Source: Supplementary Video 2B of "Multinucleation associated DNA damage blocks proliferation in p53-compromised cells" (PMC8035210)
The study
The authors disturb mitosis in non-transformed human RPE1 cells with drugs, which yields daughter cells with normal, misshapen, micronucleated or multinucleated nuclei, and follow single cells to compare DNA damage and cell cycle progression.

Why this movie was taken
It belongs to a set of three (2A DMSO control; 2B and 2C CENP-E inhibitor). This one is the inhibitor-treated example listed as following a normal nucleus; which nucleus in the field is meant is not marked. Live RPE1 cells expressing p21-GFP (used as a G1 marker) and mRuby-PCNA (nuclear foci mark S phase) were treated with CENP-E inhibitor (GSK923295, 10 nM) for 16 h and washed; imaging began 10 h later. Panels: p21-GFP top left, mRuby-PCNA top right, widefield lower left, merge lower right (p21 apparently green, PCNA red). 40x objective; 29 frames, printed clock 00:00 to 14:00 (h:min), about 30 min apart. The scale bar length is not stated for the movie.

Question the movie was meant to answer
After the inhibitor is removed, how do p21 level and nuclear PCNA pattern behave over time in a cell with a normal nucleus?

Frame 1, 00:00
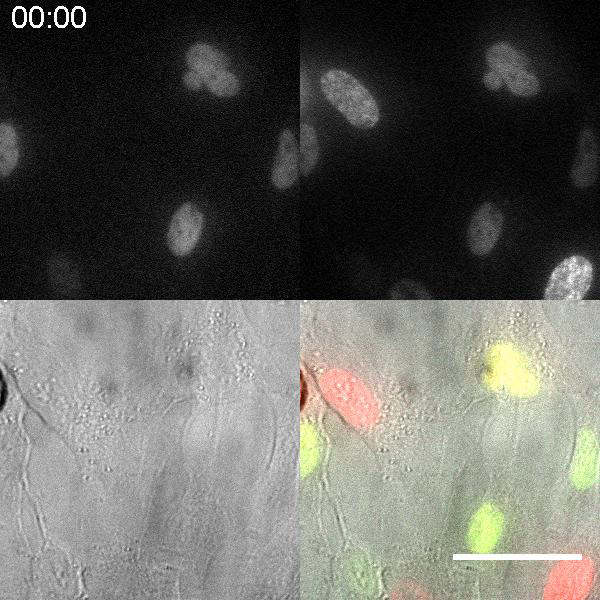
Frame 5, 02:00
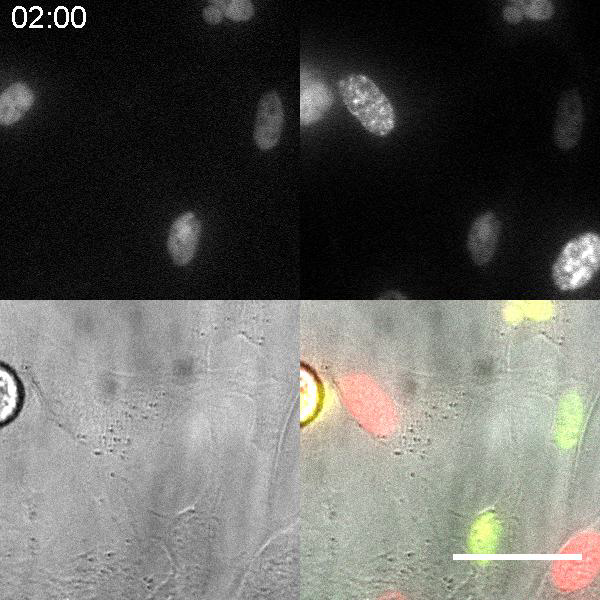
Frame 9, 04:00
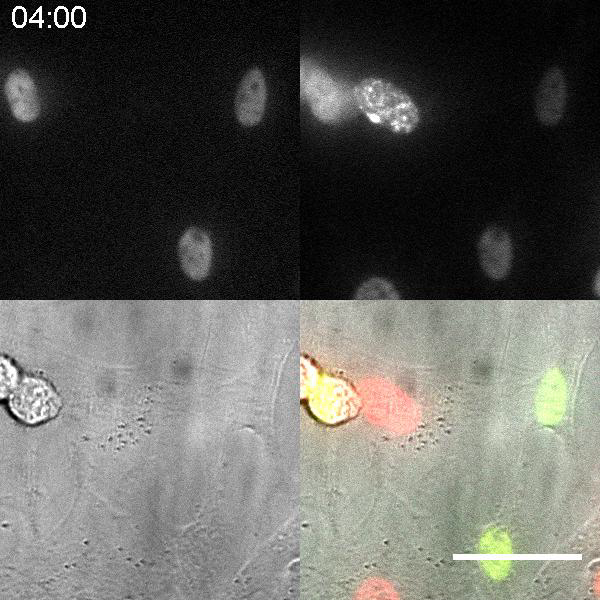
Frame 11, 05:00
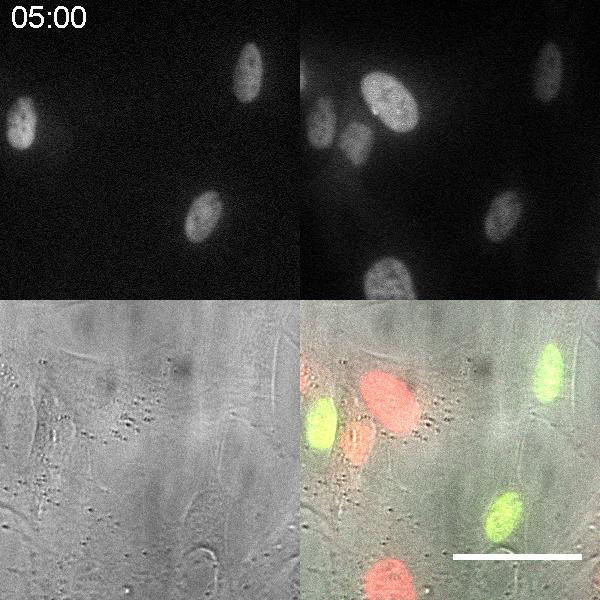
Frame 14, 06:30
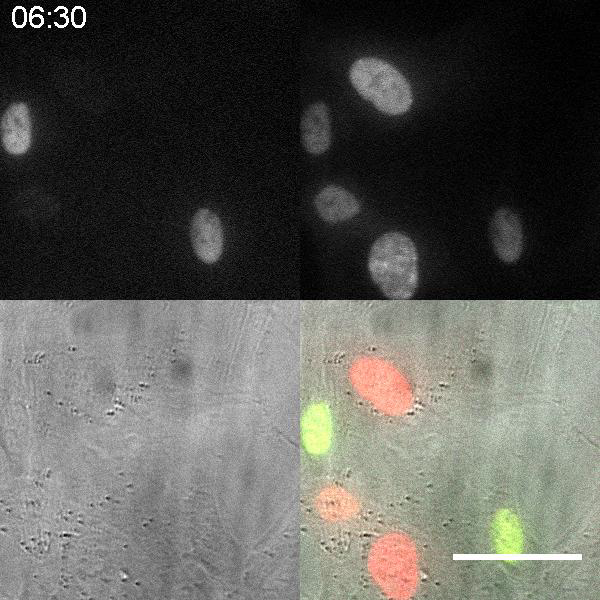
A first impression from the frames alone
A mitosis of at least 3.5 h is followed by steady p21 build-up in the daughter: possible mitotic-duration memory. Seen: the cell is already round at 00:00 and divides only by 04:00. The daughter has almost no p21 at first, then a clear rise from about 07:00 until it leaves around 09:30. Established: in RPE1 cells an abnormally long mitosis can trigger 53BP1-USP28-p53 signalling that arrests daughters through p21, even when chromosomes segregate. Inference: the delayed rise would suit such a response, but a post-mitotic p21 rise also occurs in unperturbed cells, and only one daughter is seen. The point of interest is that arrest after CENP-E inhibitor could depend on time spent in mitosis as well as on nuclear shape.

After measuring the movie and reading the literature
Slow cell division, then rising arrest protein
One cell that stayed round for at least 2.5 hours before dividing produced a daughter with a single compact nucleus that built up the arrest protein p21 over the next five hours, which fits the known response to slow division but also happens in about a fifth of undisturbed cells.

The proposed cause cannot be tested in these movies: there is no age-matched daughter of a short mitosis, no sister, no later fate and no genetic test. What follows rests on one mitosis and one of its two daughters.

The observation itself holds. At the left edge of Video 2B a cell is round from the first frame, shows a plate-like bar at 03:00-03:30 and has cleaved at 04:00. Circle fits are stable only from 01:00, so the firm bound is 2.5 h round, with 3.5 h very likely. One DMSO cell in Video 2A rounds, divides and flattens within about an hour.

The visible daughter has a single compact nucleus and flat, focus-free PCNA. Its p21 is 6.9 units above local background at 06:00 and 37 at 09:00, rising from about 2-2.5 h after cleavage. Empty-field masks give about zero, SD near 1. Over the same hours p21-bright neighbours are steady, and an S-phase nucleus with more PCNA shows no green. Readings before 06:00 lie in a neighbour's glare.

A mitotic timer response is the best explanation, about 60%. In RPE1 cells mitosis beyond 60-90 min triggers p53- and p21-dependent G1 arrest, and a CENP-E inhibitor was among the drugs used; arrest after prolonged mitosis needs 53BP1 and USP28. Against certainty, 47 of 219 unperturbed G1 cells with this reporter pair reach high p21 soon after mitosis, a p21-positive nucleus is present even in the DMSO movie, and missegregation could act the same way.

The paper does not plot this daughter. Fig 4b includes the round mother only at the crop's edge. The wider idea is already there: CENP-E-treated normal nuclei rarely show S-phase foci unless p53 is knocked down, and the Discussion calls prolonged mitosis a well-established cause of G1 arrest.

One narrow caveat remains. The paper sets rising p21 in a newborn multinucleated cell against flat p21 in an S/G2 normal nucleus. Here 1 of 1 followed mononuclear newborn also gains p21, so the rise alone is not exclusive to multinucleation. The kinetics are not shown to be equal: onset here is earlier, and relative to neighbours the multinucleated rise in Video 2C is faster. I therefore withdraw my first draft's 'similar rate'. The p53-independent block is untouched. The mechanism is known, so the score is low.

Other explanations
(1) Ordinary post-mitotic p21 rise unrelated to duration (about 20%). FOR: in unperturbed RPE1 mRuby-PCNA p21-GFP cells p21 rises further after mitosis, and 47/219 (21%) of G1 cells reach high p21 shortly after it (PMC5364389); a p21-positive nucleus is present in the DMSO movie. AGAINST: only about a fifth do so without drug, and this mother was past the timer threshold. (2) p21 from mother-cell damage or missegregation after CENP-E inhibition (about 15%). FOR: the source names missegregation as well as prolonged mitosis as causes of p53-mediated G1 arrest. AGAINST: plate-like bar, two-way cleavage, one compact nucleus (solidity 0.96-0.98); small errors would not show. (3) Imaging stress (under 5%): the p21-bright neighbours held steady. (4) Measurement artefact (under 2%): excluded for 06:30-09:00. Causes 1-3 may combine with the timer.

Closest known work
Nearest: PMC11821534 (opened, passages): RPE1, mitosis beyond 60-90 min gives p53- and p21-dependent G1 arrest; CENP-E inhibitor included. Same: cell type, delay, G1 response. Differs: controlled durations, FUCCI reporter, MDM2 mechanism. PMC4946878 (opened, passages): prolonged mitosis in RPE1 arrests through 53BP1-USP28-p53-p21; mainly centrosome loss, fixed p21 staining. PMC5364389 (opened, passages): same reporter pair in RPE1, p21 rise after unperturbed mitosis, 21% high-p21 arrest; no drug or delay. PMC10702821 and PMC12550545: search openings only. Left as new: only a single live p21-GFP trace of a mononuclear daughter after CENP-E inhibitor washout, an expected outcome.

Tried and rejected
Bleed-through, gain drift, saturation and background as causes of the rise: rejected for 06:30-09:00. Mother's own p21: unreadable (overlap). 2A newborn daughters as control: at the noise floor (single merged-mask readings -0.4 to 5), too short and with a strong background gradient. A p21-positive nucleus in 2A reads 26 falling to 8, partly from that gradient. Claim of a similar slope in 2B and 2C, made in my first draft: withdrawn, see novel_case. Sister and later fate: off-frame. The second long-round cell in 2C stays round to 14:00, and the second 2B mitosis is still round at 14:00, so neither gives a daughter to test. 1C not opened (no p21 channel).

